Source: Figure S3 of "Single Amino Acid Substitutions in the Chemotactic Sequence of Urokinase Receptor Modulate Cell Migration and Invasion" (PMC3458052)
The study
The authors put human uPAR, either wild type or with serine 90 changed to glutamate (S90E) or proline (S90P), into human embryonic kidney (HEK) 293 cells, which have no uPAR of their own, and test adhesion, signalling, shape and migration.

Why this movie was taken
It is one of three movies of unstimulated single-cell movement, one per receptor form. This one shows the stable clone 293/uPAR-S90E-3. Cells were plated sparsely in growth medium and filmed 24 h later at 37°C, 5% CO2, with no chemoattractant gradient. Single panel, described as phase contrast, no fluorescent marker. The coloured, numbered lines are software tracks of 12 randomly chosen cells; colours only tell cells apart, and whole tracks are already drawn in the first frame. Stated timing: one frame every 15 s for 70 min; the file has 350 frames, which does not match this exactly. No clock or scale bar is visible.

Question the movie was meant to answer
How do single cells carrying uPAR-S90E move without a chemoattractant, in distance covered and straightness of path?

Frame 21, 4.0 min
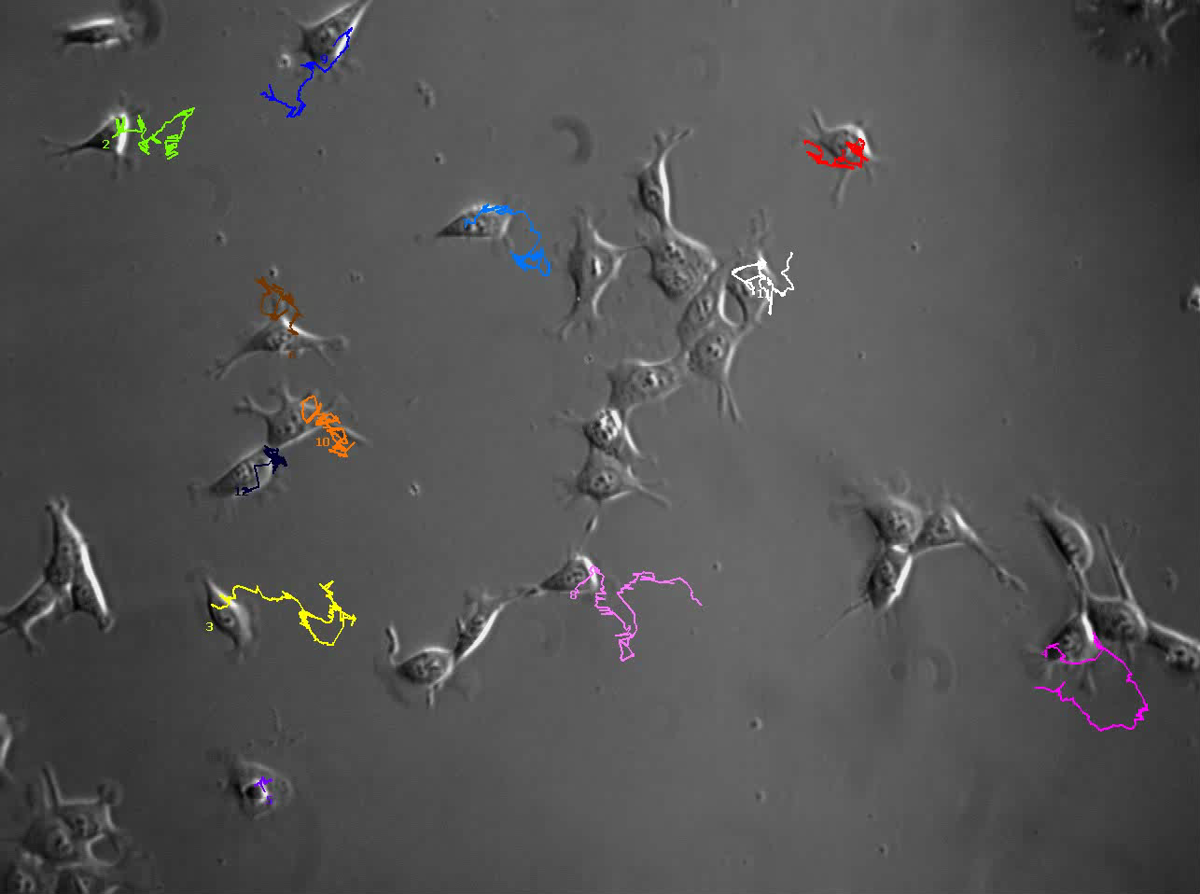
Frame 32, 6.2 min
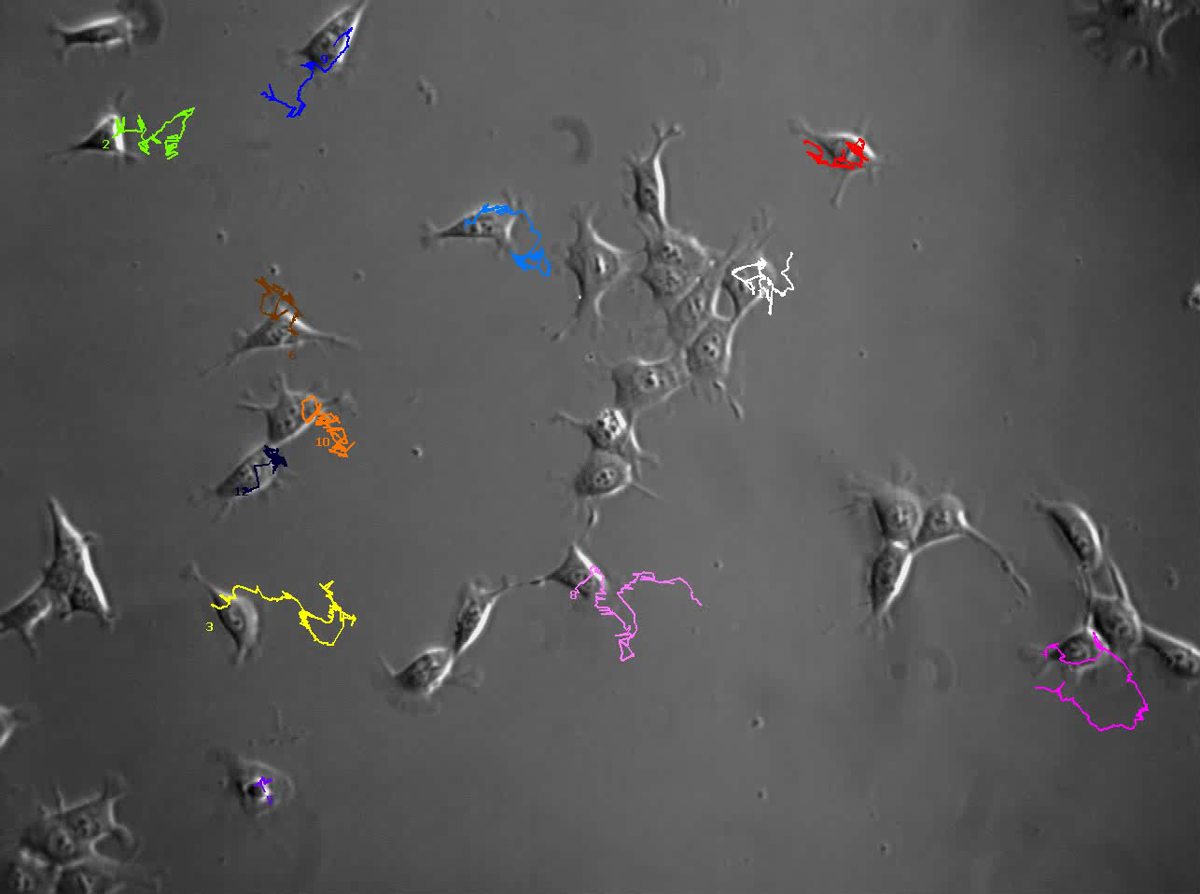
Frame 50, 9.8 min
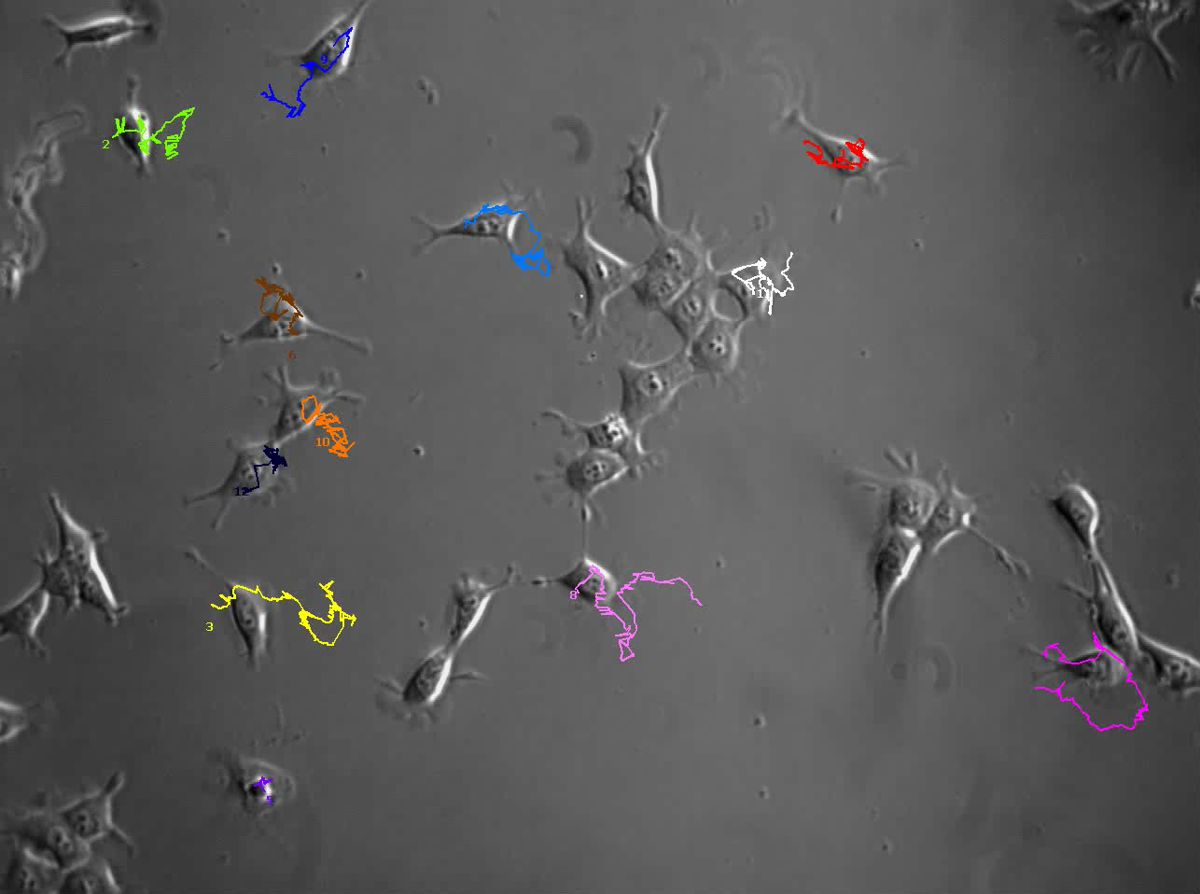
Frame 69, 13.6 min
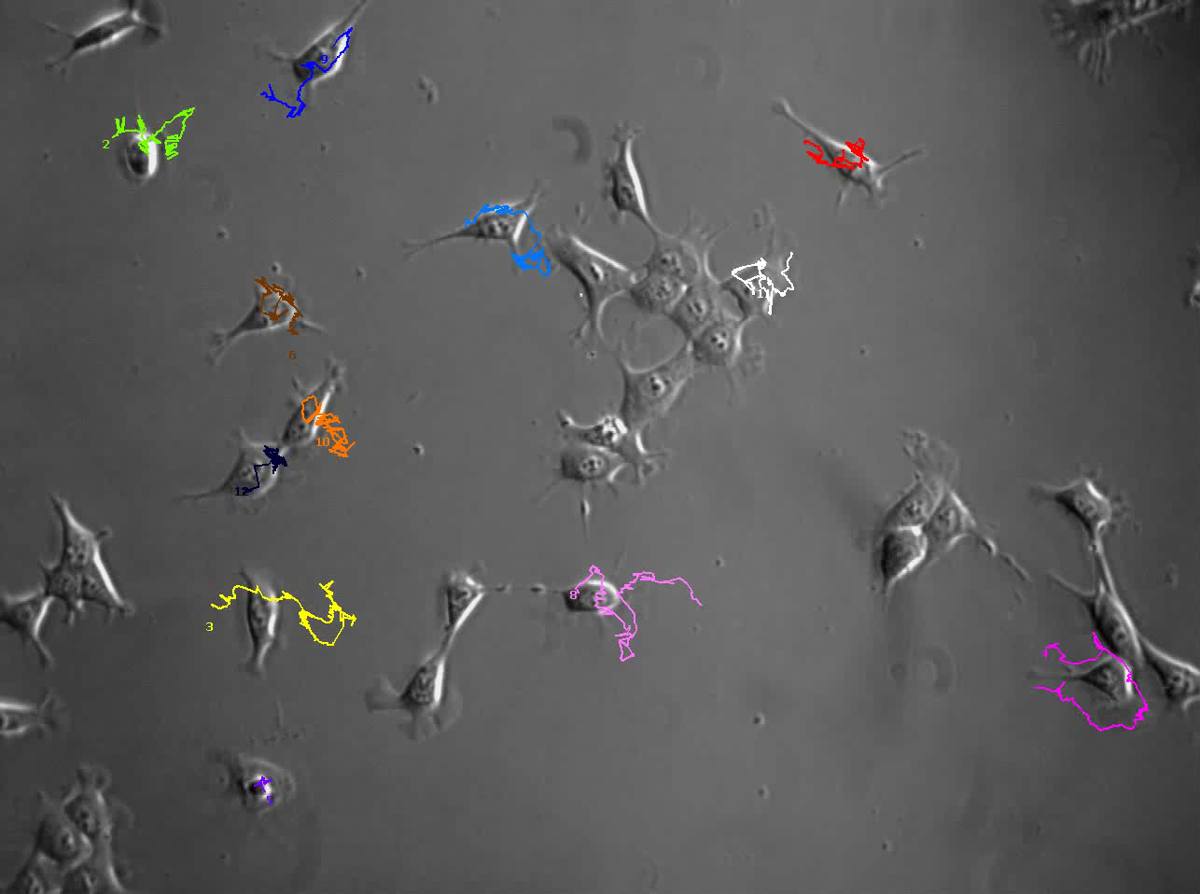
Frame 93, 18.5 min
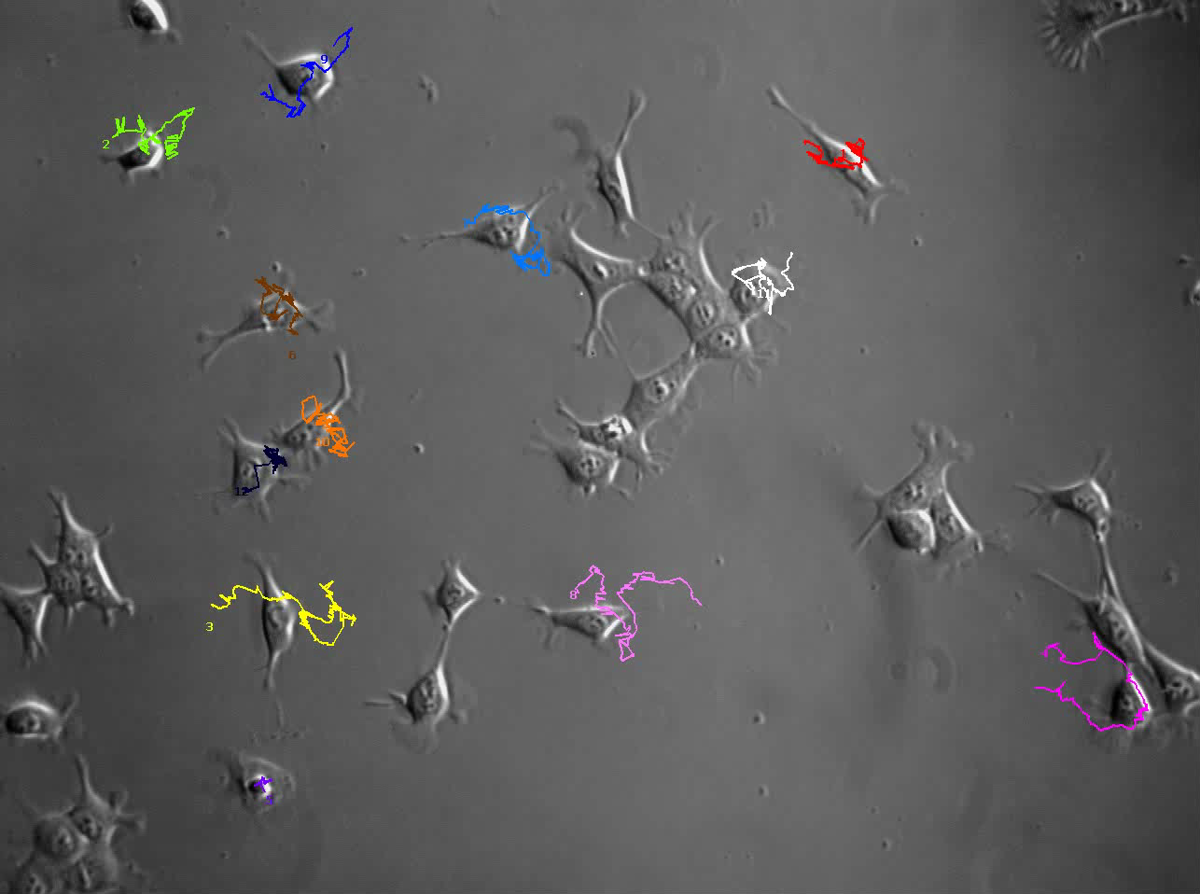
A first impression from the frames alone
A contact-born beaded strand lasts about 45 min, then breaks on one side of its bead and recoils with a slowing time course. The strand appears after the two cells touch in the first minutes and is drawn out as they separate. It carries a large bead that hangs nearly still for a long time. At about 48.6 min the strand breaks on cell 8's side; the bead runs toward the pair, fast and then slower, and cell 8's corner shortens. The frames show a long-lived, tensed link. A tunnelling nanotube or a membrane tether formed as touching cells move apart fits best. A late midbody bridge, with the bead as midbody and one-sided severing, is a weaker alternative because the link seemed to form by contact. Identity and contents are unknown.

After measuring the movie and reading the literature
Beaded thread between cells snaps and reels in
In one filmed event, a thin beaded thread already spanning two cells at the start stretches for about 49 minutes, gives way near one cell, and is pulled with its two beads towards the other side over about five minutes, slowing as it goes.

This rests on one event. Two HEK cell groups in the S90E movie are joined by a hair-thin strand carrying beads. The first reader described it as born by contact, hanging still, then snapping with a slowing recoil. Only the last part stands.

What cannot be tested comes first: the film has no marker, so whether the strand is a nanotube, a membrane tether or an old division bridge is not decided.

In frame 1 the large bead already sits on cell 8's edge and faint material lies in the gap. The birth is unseen; the life is about 49 minutes if that material is the link, or about 43-45 from when the strand is plainly isolated. The bead is not still: it covers 44 by 82 pixels before the break. A smaller bead, which the reader missed, travels with it (correlation about 0.9).

Between frames 243 and 244 the large bead jumps 9 pixels after drifting about one, then slows over some 95 pixels, fitted by an exponential of about two minutes. The small bead starts in the same frame and moves 0.60-0.64 as far for about three minutes, while the gap between them shrinks from 66 to 23 pixels. A dot stuck to the glass stays put. Debris and flow do not explain this. Release on cell 8's side is inferred from direction; the last stretch of strand is not clearly resolved there, and cell 8's edge was already withdrawing. The beads do not share one time constant and the small one stops first, which speaks against a simple elastic rod and leaves room for active reeling in.

A strand also breaks in each of the two companion movies opened. In wild type one is drawn out after a filmed contact and is half gone within one frame; in S90P one shortens over about ten frames. Neither carries a large bead, so the recoil's slowness does not go with beads, and nothing marks it as an S90E effect.

A tether left by separating cells is most likely. A division bridge keeps about three chances in ten: the only division control covers 24 minutes.

The source paper's passages and Figure 3 give only path length, tortuosity and morphology. Elastic, breakable nanotubes loaded by cell movement are known in HEK293 cells, and tension rupture of division bridges in fibroblasts. What is left as new is one two-bead recoil curve.

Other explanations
1. Late cytokinetic bridge with L = midbody, ~30%. For: one large dense bead present from frame 1; small neighbouring cells; release on one side of it and the bead goes to the other cell; origin unseen. Against: a second bead on the same strand (not decisive); no division of these cells in the film; in s001 the 1 known division followed still has a short thick sister link without a comparable bead about 24 min after anaphase (frames 230-350). That control is shorter than this strand's age and cannot exclude the rival. 
2. Free debris moved by flow, <3%. Against: L and S co-move, same start frame, near-fixed ratio, nearby dot stays put. 
3. Substrate-bound retraction fibre, ~5%. Against: the strand sweeps sideways tens of pixels with the cells. The stationary dot may be residue on the glass (inference). 
4. Active transport or active pulling of the beads by the pair, with or without a break, ~5-10%. For: S and L do not share one time constant and nearly the whole S-to-pair length is taken in. Against: abrupt common start. 
5. Tracking, codec or frame artefact, <2%.

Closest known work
Nearest: PMC9551289 (opened, keyword passages), nanotubes in HEK293 cells. Same: same parent line, tubes hang above the glass, form and are loaded as cells move apart, are elastic and break when pulled; cites lifetimes of a few to tens of minutes; tubes elongating slower than 0.5 um/min are more stable. Differs: AFM and flow measurements; the passages returned show no beaded spontaneous recoil curve. Left as new: only a two-bead displacement curve for one natural break. 
PMC5823655 (opened, passages): fibroblast cytokinetic bridges stretched until they rupture. Same: tension break; differs: known sisters, suspension-treated. 
PMC13237313 (opened, passages): review naming cell dislodgement as a formation mode and warning that cytokinetic bridges must be told apart (Cep55). 
PMC9806176 (opened, passages): urothelial nanotubes pulled by optical tweezers spring back. 
PMC7018976 (abstract opening only): model of beaded nanotubes. 
PMC9730121 (abstract opening only): bridge tension in abscission. 
A uPAR-plus-nanotube search listed no such report.

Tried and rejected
Contact birth during the film: not supported, bead and faint gap material are present in frame 1. Nearly stationary bead: rejected by tracking. Uniform fixed-end elastic rod: the 0.6 ratio would put the anchor about 100 px beyond S, but S travelled about 50 px and had nearly reached the pair. A link to S90E: no support, strands also break in wild type and S90P. 'Slow because beaded': weakened by the slow bead-free S90P strand. Midbody control in s001: uninformative beyond about 24 min. Another beaded link at the right of the main movie gives no clean bead recoil. Recoil curves of s001 and s002 were not fitted. Absolute speed not claimed: no scale bar. The S tracker failed at frame 236 (passing debris) and after 265; neither was used in the fits.

